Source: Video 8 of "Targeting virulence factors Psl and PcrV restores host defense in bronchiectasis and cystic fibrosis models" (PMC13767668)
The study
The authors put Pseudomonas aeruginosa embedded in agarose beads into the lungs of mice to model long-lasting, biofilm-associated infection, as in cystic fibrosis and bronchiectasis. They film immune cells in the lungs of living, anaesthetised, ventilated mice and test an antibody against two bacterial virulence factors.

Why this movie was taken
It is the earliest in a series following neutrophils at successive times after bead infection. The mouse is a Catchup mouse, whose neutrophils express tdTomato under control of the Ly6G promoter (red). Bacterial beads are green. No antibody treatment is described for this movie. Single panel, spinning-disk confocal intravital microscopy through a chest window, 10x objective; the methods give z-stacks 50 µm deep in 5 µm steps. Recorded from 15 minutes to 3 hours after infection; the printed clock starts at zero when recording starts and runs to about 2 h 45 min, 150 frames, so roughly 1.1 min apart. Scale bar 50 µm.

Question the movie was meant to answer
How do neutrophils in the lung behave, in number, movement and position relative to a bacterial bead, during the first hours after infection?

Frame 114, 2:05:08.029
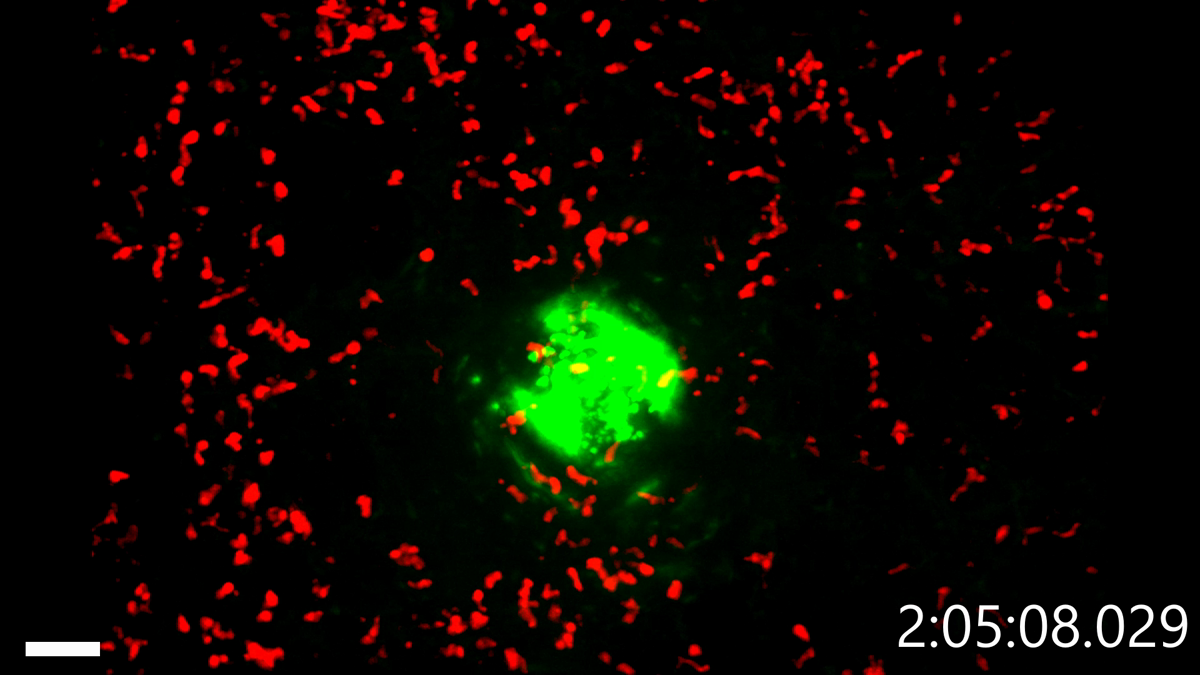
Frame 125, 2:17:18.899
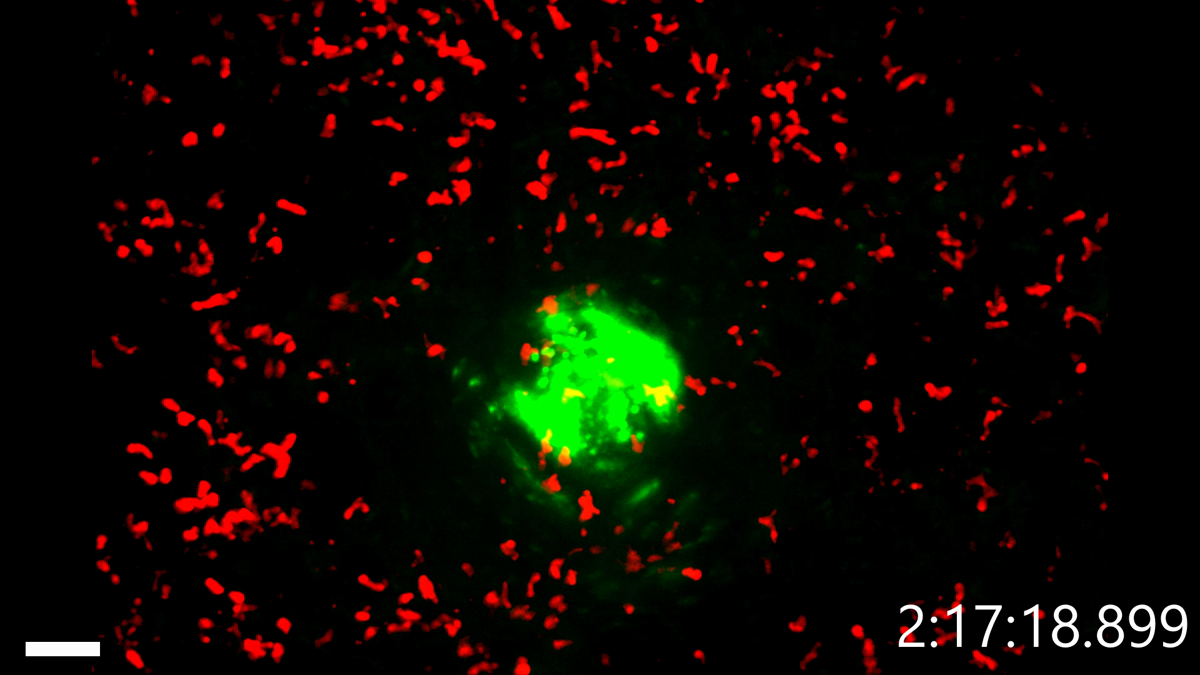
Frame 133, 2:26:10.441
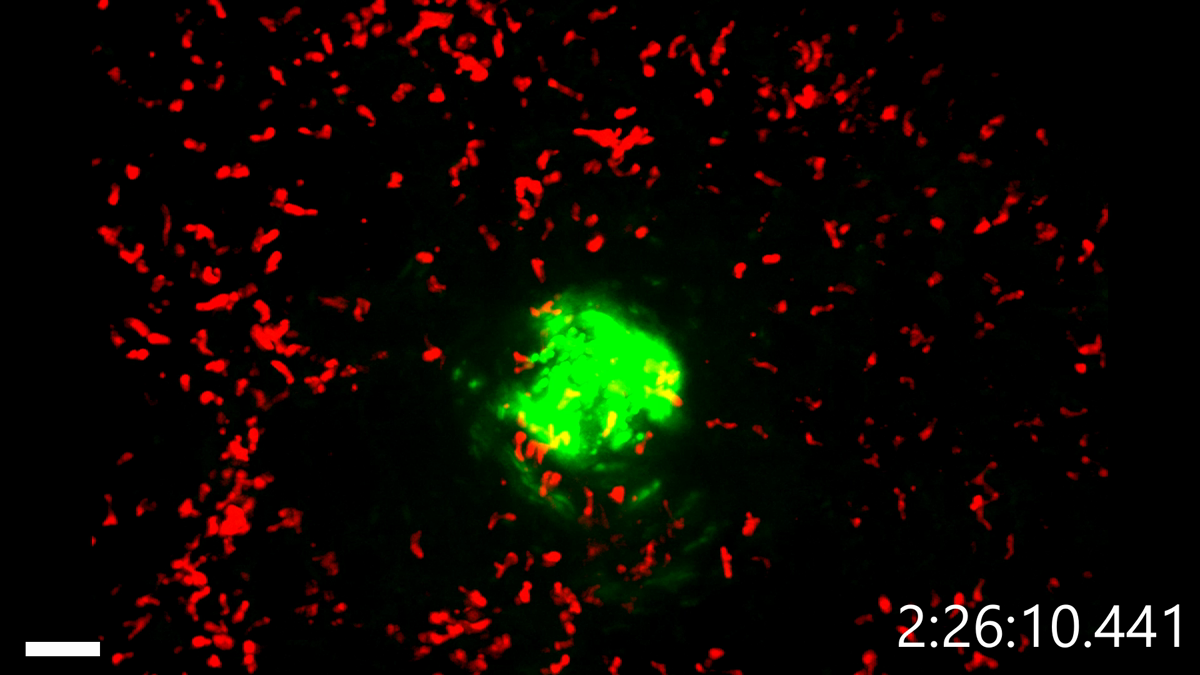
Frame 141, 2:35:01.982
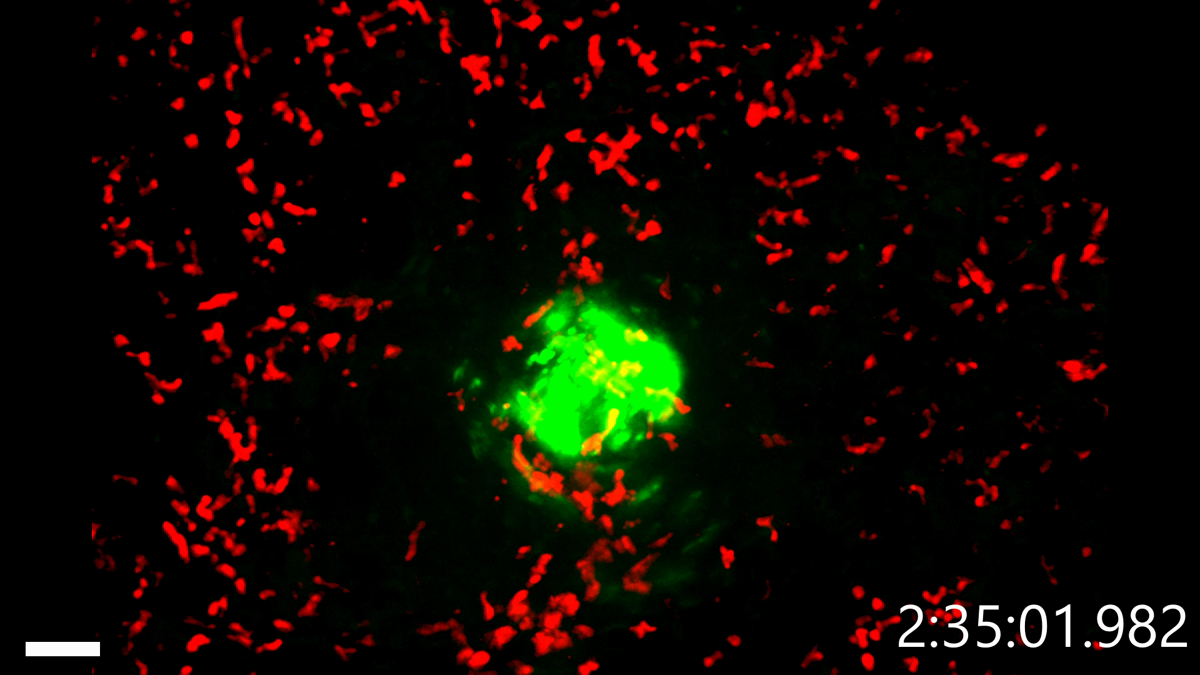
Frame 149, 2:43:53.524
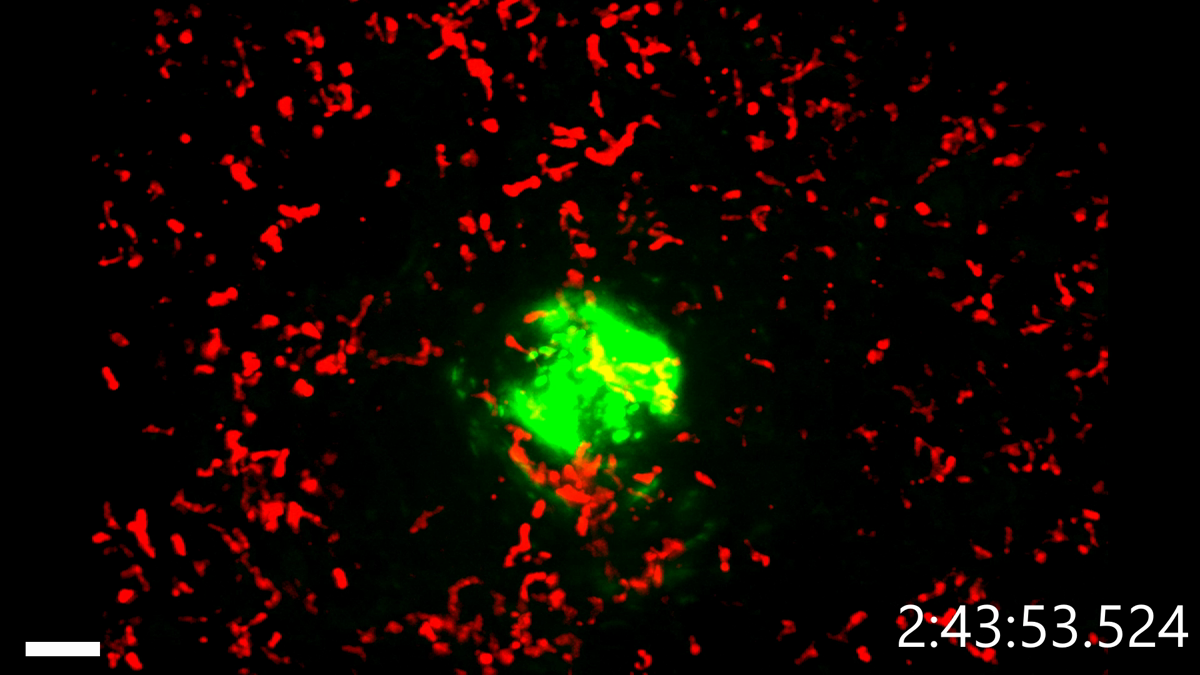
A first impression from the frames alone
Bacterial-channel flecks outside the bead seem to increase before and during late neutrophil gathering. Seen: early close-ups show mainly one bright fleck and a few faint ones beside the bead. From about 2:02, and more clearly from 2:12 to 2:21, several separate flecks appear in a loose group, and some look larger by 2:35. Neutrophils thicken at the nearby lower-left rim from about 2:20. Faint alveolar-wall signal dims over the movie, so the flecks are not simply following a general rise in background. Inference: bacteria may be escaping or growing outside the gel, or phagocytes may be carrying them off. That would turn a shielded target into an accessible one and could start local retention. A slow focal drift could also bring existing flecks into view.

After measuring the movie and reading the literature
Bacterial specks brighten and rearrange beside a bead
In one film, bright specks beside a bacterial bead rise from about one to three late on, but fainter specks were already there at the start, and the one abrupt break-up in that group kept about the same total brightness, so new bacteria need not have escaped.

The tests that would settle this cannot be run here: no macrophage label in this movie, no raw depth stack and no sterile beads. What follows concerns one bead in one mouse.

Bacteria held in an agarose bead should be shielded from immune cells, so new bacteria outside it would matter. The first reader saw flecks beside the bead increase from about two hours. For the brightest flecks that is right: the left field holds about one through frames 11-110, two or more from frame 111 and three at the end. But the first ten frames already hold two, fainter counts barely rise, and the integrated signal dips and returns to about its starting level. Most late flecks are older ones that brighten or move.

The clearest change comes between frames 145 and 146. The main fleck, in place for about 160 minutes, loses about 80% of its signal while a new spot appears beside it and another gains. The patch's total stays the same: 29-33 thousand units before, 30-32 after. Conserved light means relocation for this event. It is not unique: 8 of 34 flecks show abrupt losses, four with comparable nearby gain, though drift or bead light may explain the other three.

I favour handling by an unlabelled phagocyte, at about 45%. In the planktonic movie most flecks lie on macrophage label, far above chance, although many also overlap the neutrophil mask. At 6-8.5 hours, cell-sized green blobs change shape and relocate near a bead, yet overlap macrophages only weakly. A local tissue or depth shift is a strong rival: the nearest control field lost sharpness one step earlier. A neutrophil sat beside the fleck during the break-up, but two earlier visits had no effect.

Escape or growth is not shown, but not excluded: the second fleck brightened beforehand more than loss from the main one explains, and extra-bead flecks rise from 36 to 55 in the later movie, with a shrinking mask as confounder. Neutrophils first thickened at the lower-left rim before the fleck changes. A larger second wave followed them, but away from the fleck sector. A causal link is untested.

The source text does not describe early flecks outside the bead; it reports minimal release by day 3. Its main figures could not be viewed. Phagocyte handling of P. aeruginosa is known from this same paper, and passing of microbes between phagocytes from zebrafish. What remains new is small: one fleck group followed over three hours, with one unexplained break-up.

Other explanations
1. Local tissue movement or depth change brings existing flecks into or out of the projection: about 30%. For: drift of 48 px, U-shaped total light, lower sharpness in the nearest control field one step before the break-up, 1.3 px residual shift there, other abrupt changes. Against: conserved light, two control fields unchanged, an abrupt local step.

2. A neutrophil breaks up or takes the fleck: about 10%. For: present through the event. Against: 2 earlier visits without effect; almost no red in the new spot (red about 2).

3. Bacteria escaping from the gel or growing outside it: about 10%. For: bright flecks rise; the second fleck brightens before the break-up and the three-site sum rises from 16.5k (frames 100-119) to 22.5k (140-144), which loss from the main fleck does not explain; V4 count rises at 6-8.5 h. Against: total light only returns to its starting level; faint-fleck counts barely rise.

4. Registration, display or bleed-through artefact: about 5%. Early flecks approach display saturation, which limits absolute sums; the main fleck has no saturated pixels in frames 138-150.

Retention claim: the first rim rise precedes the fleck changes; the second, larger one (frames 129-150) follows them, so order alone does not exclude a link to that wave. But it occurs at the lower-left and lower-right, not in the fleck sector. Cause untested.

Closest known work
Nearest: PMC13767668 (source, opened): same model; macrophages take up free P. aeruginosa within 2 h and approach beads early. What is left as new is only the track of one pre-existing extra-bead fleck group over the first 3 h, with one conserved break-up.
PMC5700069 (opened at passages): human neutrophils reduce P. aeruginosa biofilm in vitro with anti-Psl antibody; differs in being antibody-dependent, in vitro and bulk.
PMC6746390 (opened at passages): phagocytes pass fungal conidia to one another in live zebrafish; differs in organism, and there the cells are identified.
PMC8089477 (search entry only): lung neutrophils capture and cluster round E. coli; no beads.
Six searches of titles and abstracts found no closer case; this is a limited test.

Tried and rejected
A flat count at every brightness: rejected, bright flecks rise from about 1 to 3. A unique break-up: rejected, 4 of 8 abrupt losses among 34 flecks have nearby gain of at least 0.7 of the loss. Global focus jump at frame 146: not supported by two control fields, but the nearest field lost sharpness one step earlier, so a local one remains. Red bleed-through: rejected. Macrophage overlap in V4: weak. Growth as the source of the break-up pieces: not needed, since the local total is conserved.

